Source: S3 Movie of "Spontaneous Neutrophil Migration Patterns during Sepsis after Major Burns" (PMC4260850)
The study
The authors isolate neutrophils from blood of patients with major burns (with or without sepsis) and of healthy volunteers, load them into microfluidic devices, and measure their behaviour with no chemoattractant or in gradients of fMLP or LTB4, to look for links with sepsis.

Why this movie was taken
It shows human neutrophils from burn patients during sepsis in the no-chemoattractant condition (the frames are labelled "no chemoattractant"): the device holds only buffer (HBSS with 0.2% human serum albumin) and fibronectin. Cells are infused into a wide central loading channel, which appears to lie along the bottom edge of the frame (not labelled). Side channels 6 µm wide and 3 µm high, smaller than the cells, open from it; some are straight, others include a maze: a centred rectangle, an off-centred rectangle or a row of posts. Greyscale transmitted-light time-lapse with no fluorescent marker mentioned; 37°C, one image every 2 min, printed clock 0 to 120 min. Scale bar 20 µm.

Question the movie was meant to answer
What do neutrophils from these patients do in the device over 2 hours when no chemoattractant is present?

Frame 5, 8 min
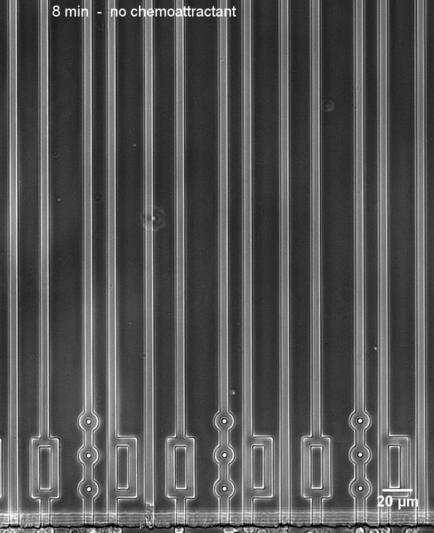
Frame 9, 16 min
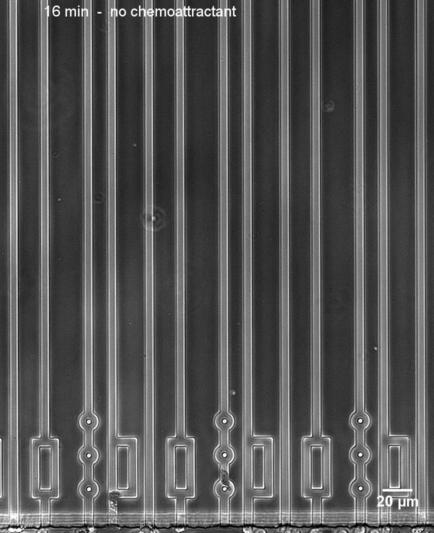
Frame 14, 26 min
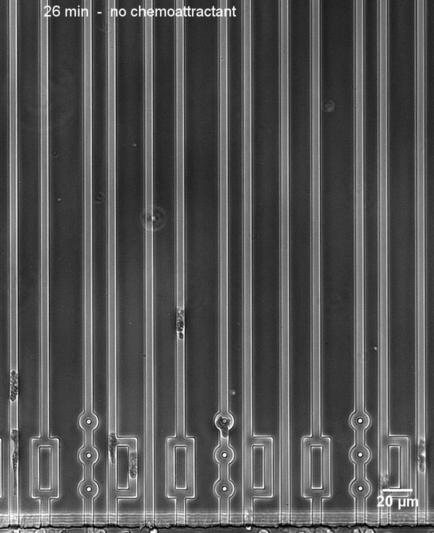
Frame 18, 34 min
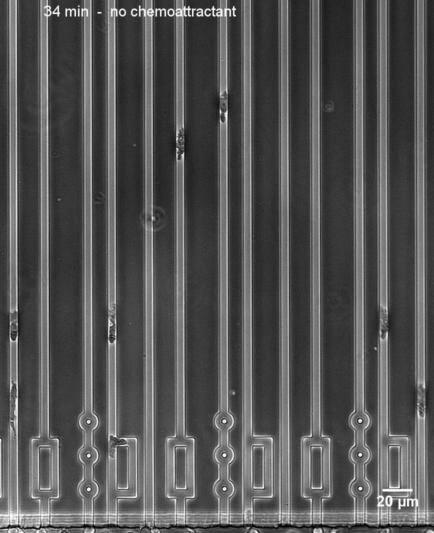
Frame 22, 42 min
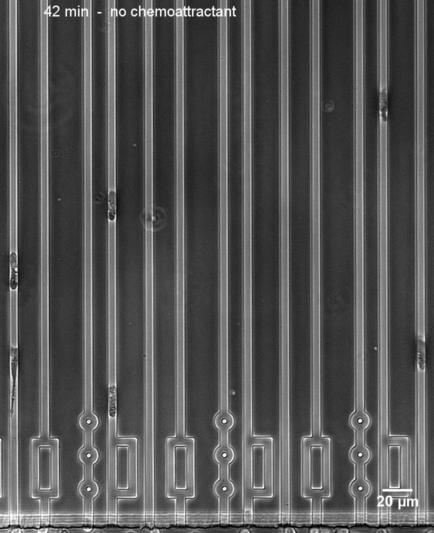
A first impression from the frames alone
Vigorous spontaneous migration without chemoattractant, in several distinct patterns. Seen: with only buffer and fibronectin, about eight cells occupy confining channels by 26 min. Patterns include fast persistent exit (about 20-33 µm/min), slow gliding (2-5 µm/min), pulsed stretch-and-catch-up, oscillation with reversal, stall, and probe-and-retreat. Known: unprimed neutrophils are expected to stay mostly put without a stimulus. Inference: these cells were primed before loading, or are stimulated by the device or by each other. The mix of patterns may carry more information than mean speed and could serve as a signature of the patient's state.

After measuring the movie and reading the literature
Septic neutrophils crawl unprompted, then run down
In this movie nine white blood cells from a burn patient with sepsis crawl far into narrow channels with no added attractant, which is the paper's own headline result; the cells that stay in view also slow down and most turn back before two hours.

No tracer beads and no healthy or non-septic buffer-only movie were available, so cause cannot be tested here.

Neutrophils normally wait for a signal. In this movie of cells from burn patients in sepsis, nine cells crawl far into channels narrower than themselves with only buffer and fibronectin present, eight by 26 min. Three of nine leave the field at mean speeds of 15-17 µm/min, one peaking at 30. Six stay in view with outward means of 2.4-8.0. Others probe the entrance and withdraw, and one backs up among posts before running out. The mixture the first reader described is there; the fast mean speeds were stated a little high.

The motion is chiefly the cells' own. In one closed channel two cells move oppositely in 13 frames, though together in 15. In the other shared channel the lower cell stalls while its neighbour goes on. A test for movement shared across channels is negative (p = 0.14) and does find a shared pulse when one is added. Against this, two or three cells jerk backward together at frames 34-35, 45 and 50-51, and three cells turn within ten minutes of each other. Small disturbances may contribute to some reversals.

Priming before loading is an inference. It rests on the paper's controls: healthy cells average 0.83 entries against 14.9 for burn patients, from three healthy donors. A whole-blood assay finds healthy cells moving spontaneously too. LPS makes neutrophil-like cells migrate spontaneously, which fits priming. Signals between cells are not excluded.

The finding belongs to the source paper. Spontaneous migration in sepsis is its title and abstract, Fig 2B shows an oscillating cell, the score was designed around long and oscillatory movement, and Figs 3 and 4 carry the blinded comparison, with ROC area 0.804 and overlapping groups.

What I did not find there is slowing with time. All six cells that stay in view end slower than they began, and five clearly turn back. Pooled medians fall from 13 to 0.17 µm/min, but this exaggerates because the three fastest cells left. One late entrant was still moving at 5 µm/min when the others had nearly stopped, which hints at time since entry, from one cell. Healthy cells in fMLP still move at two hours, but donor and stimulus both differ. Fading of priming over 40-120 min is reported for non-adherent cells; light damage or poor buffer would look the same. This is a minor, unrepeated observation.

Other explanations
1. Passive flow as the main cause: about 3%. Against: opposed motion, a stalled cell beside a moving one, closed channel ends, failed shared-motion test. For: the three partly shared backward jerks, which could contribute to some reversals. Leakage round cells means none of this is absolute.
2. Device, fibronectin or confinement alone: about 7%. Against: healthy cells hardly enter the same device. For: a whole-blood assay finds healthy cells do move spontaneously, and confined Dictyostelium run without attractant. As a co-stimulus it is not excluded.
3. Signals from neighbouring cells or residual attractant: about 15%. For: entry clusters at 14-28 min, and two pairs enter together. Against: single cells (181, 383, 360) run too. Untested.
4. Slowing as a viewing bias: partly true for the pooled medians, but 6 of 6 cells that stay also end slower.
5. Slowing from light, buffer exhaustion or dying: open. For: no donor-matched control. Against, from one cell only: cell 360, which enters near 68 min, moves at 5.2 µm/min at 80-96 min while the other cells average 0.6-1.7, which suits time since entry better than clock time.

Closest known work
Nearest: PMC4260850 (source, opened): same phenomenon and movie, with controls and a score. Left over as new: only the slowing with time, in 6 cells.
PMC6177179 (opened, passages): spontaneous migration in whole blood; healthy cells move too, and faster (21.1 against 16.9 µm/min).
PMC6422936 (opened, passages): LPS pre-treatment raises spontaneous and oscillatory migration in dHL-60 cells; cell line, not patients.
PMC5470826 (opened, passages): primed neutrophils return to rest over 40-120 min; similar time scale, but non-adherent cells and not crawling in channels.
PMC4262208 (opened, passages): persistent and random walkers without attractant in channels; Dictyostelium.
PMC5789854 (opened; little relevant returned). PMC3897492 (abstract only): oscillation between opposing gradients.
The 2018 Nature Biomedical Engineering sepsis assay was seen only as a citation and not read.

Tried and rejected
Stage drift and shared flow as the main cause were tested and not supported. First tracking run failed and mixed some cells; only the rerun is used. S1 and S2 trackers also detect fixed maze walls; only positions above the maze are used. Dropped: that cells in channel 112 repel each other (one episode, and the upper cell first approaches); that reversals are fully independent (partly shared jerks); that all nine cells slow (three leave the field still fast); a sentence in my first draft about absent jumps at 80-84, which had no basis.

